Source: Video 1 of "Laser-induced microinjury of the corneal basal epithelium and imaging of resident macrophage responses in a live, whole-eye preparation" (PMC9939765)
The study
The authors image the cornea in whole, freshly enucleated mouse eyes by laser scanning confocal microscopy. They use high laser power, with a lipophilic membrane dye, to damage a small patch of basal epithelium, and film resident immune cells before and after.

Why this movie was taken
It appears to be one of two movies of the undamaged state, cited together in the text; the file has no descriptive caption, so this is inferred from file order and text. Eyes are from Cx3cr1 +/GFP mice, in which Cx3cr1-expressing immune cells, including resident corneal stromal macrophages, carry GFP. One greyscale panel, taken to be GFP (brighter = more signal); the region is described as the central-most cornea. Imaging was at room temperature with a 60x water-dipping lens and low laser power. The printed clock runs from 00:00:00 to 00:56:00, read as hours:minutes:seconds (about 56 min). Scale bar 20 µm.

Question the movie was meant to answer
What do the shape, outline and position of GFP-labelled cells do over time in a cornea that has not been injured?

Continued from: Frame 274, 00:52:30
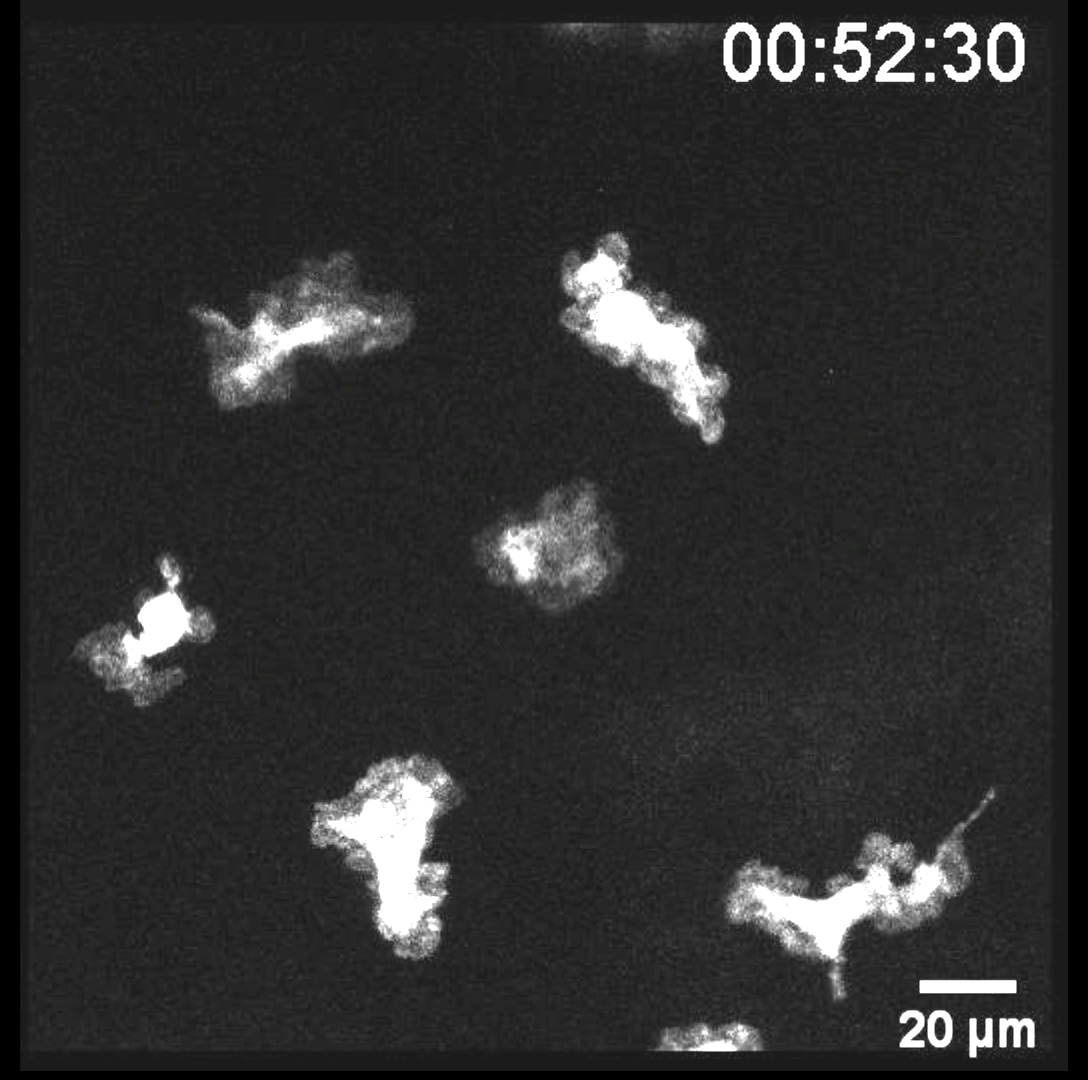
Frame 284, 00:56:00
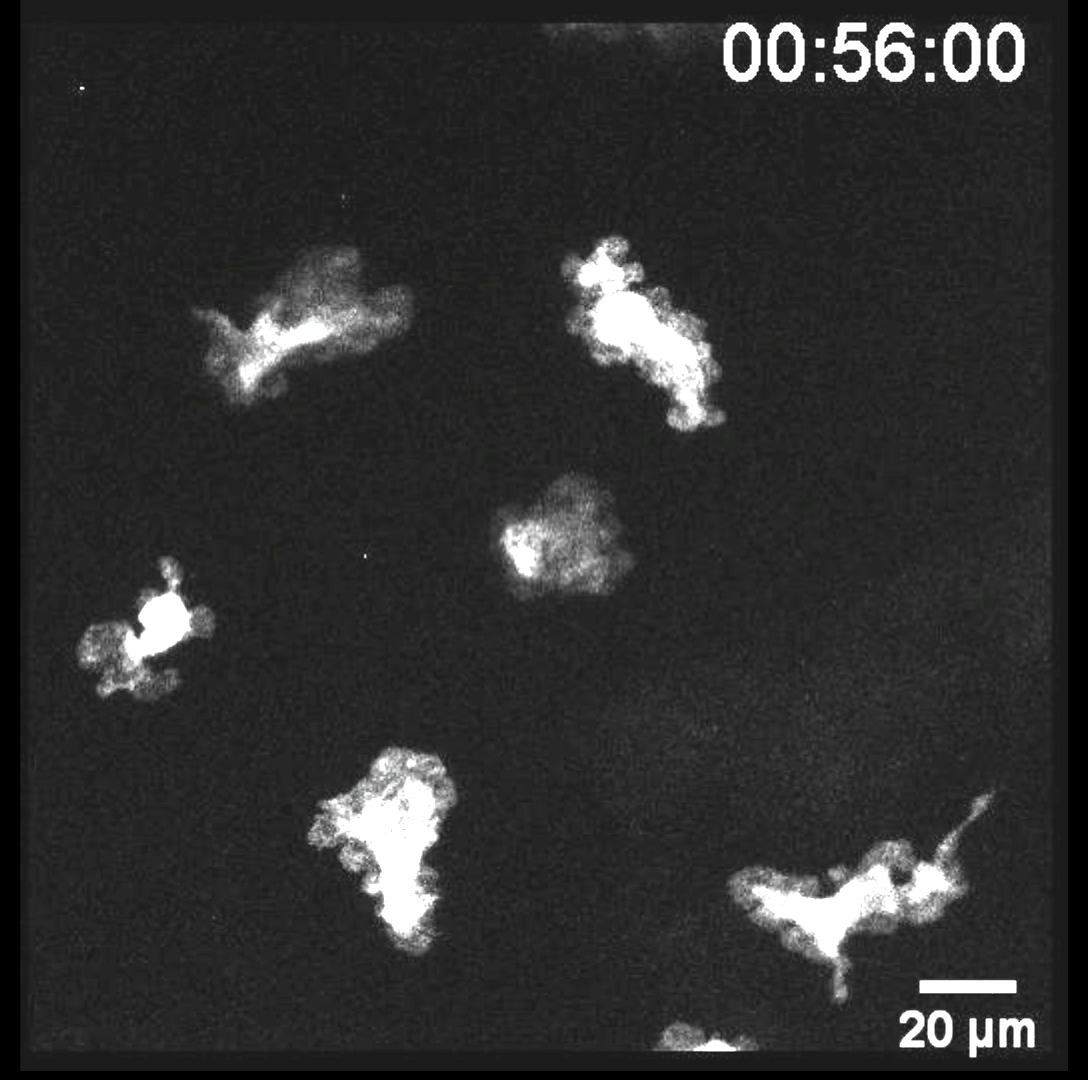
The resident cells reach the printed end of the recording without new information, because 00:56:00 repeats 00:45:30, including isolated noise specks. The stretched cell's closed ring, the swelling near its process tip and the two-lobed foot of the bright elongated cell are the shapes already described there, so they are neither renewed folding nor a repeated behaviour. The last three printed times together replay 00:38:30 to 00:45:30 in the same order, which makes one sequence look like a rhythm.

The genuine record therefore spans about 45 minutes. Over that time no cell touches a neighbour or clearly crawls away, and only the faint sheet-like cell creeps, by about 4 µm. The stretched cell keeps both thin processes while its broad lobes come and go. This uninjured baseline, at least in the excised, room-temperature eye, is restless at the edges and almost stationary in the bodies, so reshaping alone would not signal injury.

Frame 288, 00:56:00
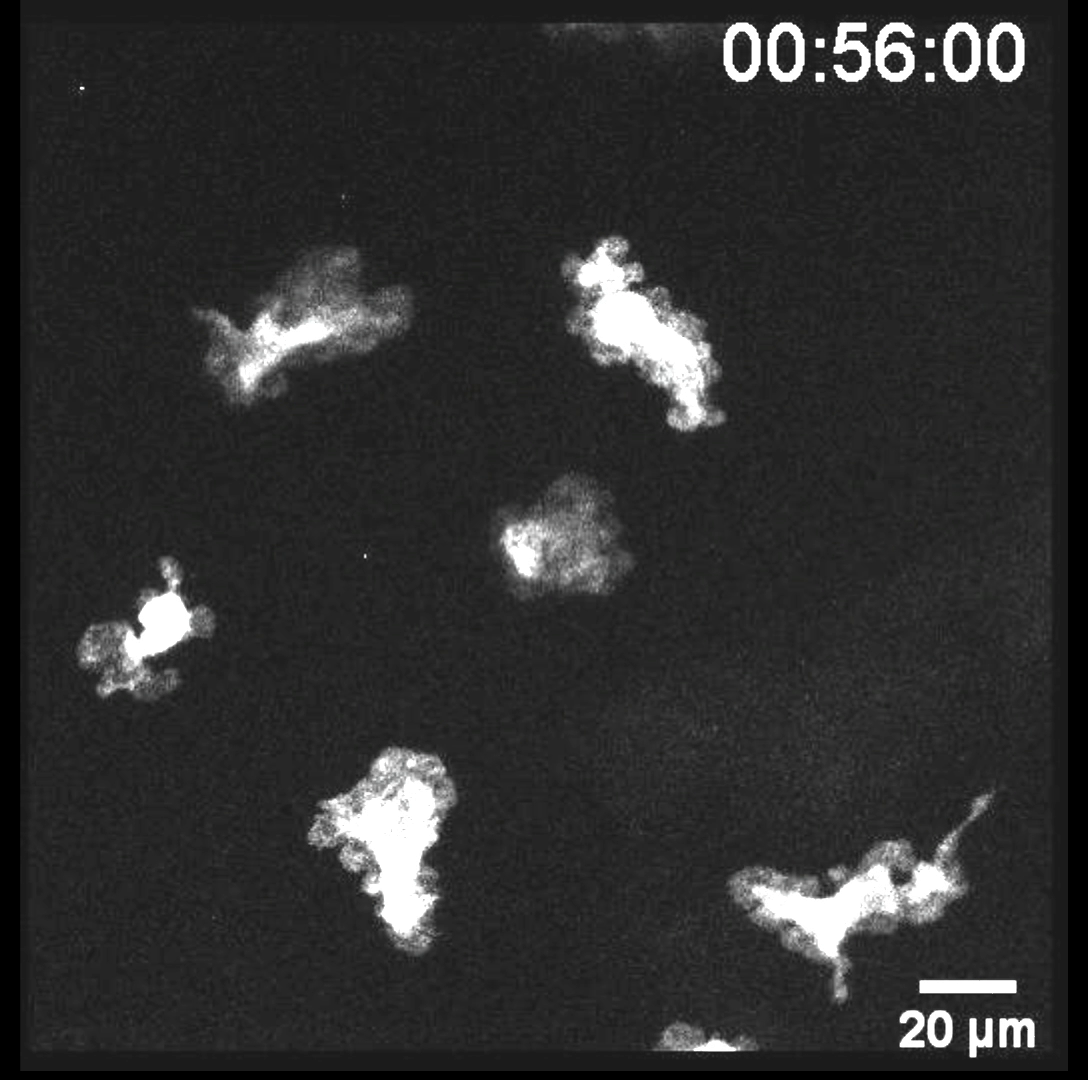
The resident cells show no further change because the clock still reads 00:56:00 and the picture is simply held on screen; it is the image of 00:45:30 again. The stillness does not mean the cells have stopped: in every genuine 3.5-minute step up to 00:45:30, their margins visibly reshaped. The ring of lobes around the stretched cell's dark gap and the multi-armed cell's spike are therefore single moments in ongoing remodelling, not settled end states.

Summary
In the uninjured cornea, GFP-labelled resident cells, named stromal macrophages by the movie's title, constantly reshape their edges while holding separate territories. Changes appear by 00:03:30 and continue to 00:45:30. Lobes extend, round up and withdraw, probably through local actin assembly and cortical contraction, while cell bodies stay nearly fixed. Resident macrophages of the mouse peritoneal lining behave similarly, anchored in collagen while their protrusions sample fluid (PMC12193801), but fluid uptake is not reported here.

The stretched cell keeps its long process and short side process throughout; the long one ends within about 3 µm of its starting reach although its knob and shaft width change. A gap in its margin opens as a cleft by 00:21:00, is ringed at 00:35:00, open at 00:38:30 and closed again at 00:45:30, favouring folded lobes over a vacuole.

The last three printed times add nothing: 00:49:00, 00:52:30 and 00:56:00 are repeats of 00:38:30, 00:42:00 and 00:45:30, down to background noise. The independent record is about 45 minutes, and the multi-armed cell's wide lobe became a spike once, at 00:42:00; no cycle is shown.

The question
Without injury, the cells' outlines change in every 3.5-minute step, while overall form and spacing largely persist. Comparing 00:00:00, 00:21:00, 00:35:00 and 00:45:30 shows this directly. No cell contacts a neighbour or crosses the field. The faint sheet-like cell creeps about 4 µm relative to its neighbours in small steps, under half of it by 00:21:00, or roughly 5 µm per hour.

The movie answers clearly for these six cells over 45 minutes in one plane or projection. It answers only partly for normal cornea, because the eye is excised and at room temperature, and depth is unconfirmed. Changes faster than 3.5 minutes are missed. A brightness step between 00:14:00 and 00:17:30 also lifts cell-free background, so it is not new GFP. In the same paper's injury movie, cells beside the damaged patch send long arms into it within about an hour and a half; no such shared direction appears here, so direction rather than restlessness may mark a wound response.

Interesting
First, the stretched cell's processes outlast the surrounding lobes. They may be anchored to collagen or nerve, or stiffened by internal cytoskeleton. The paper's second uninjured movie shows another cell holding two knobbed thin processes for about nine minutes while its broad lobes change, so this may be a common feature. Persistence is clear; the cause is uncertain. Imaging collagen by second-harmonic signal with labelled nerves, then inhibiting integrins or microtubules, could separate these.

Second, the bright elongated cell's margin becomes more lobed, most clearly by 00:42:00 and 00:45:30. The brightness step came much earlier, so it does not readily explain this, but the other five cells show no shared trend. Blebbing from excision, cooling or light exposure is possible, though one cell is weak evidence. Fast imaging of actin and membrane, with myosin inhibition and comparison in living, warm eyes, would test it.

Third, the faint cell's steady creep could be slow migration, or a changing optical section through a tilted sheet. The shift is fairly clear, its meaning is not. Longer three-dimensional tracking against a nuclear label and fixed collagen landmarks would decide.

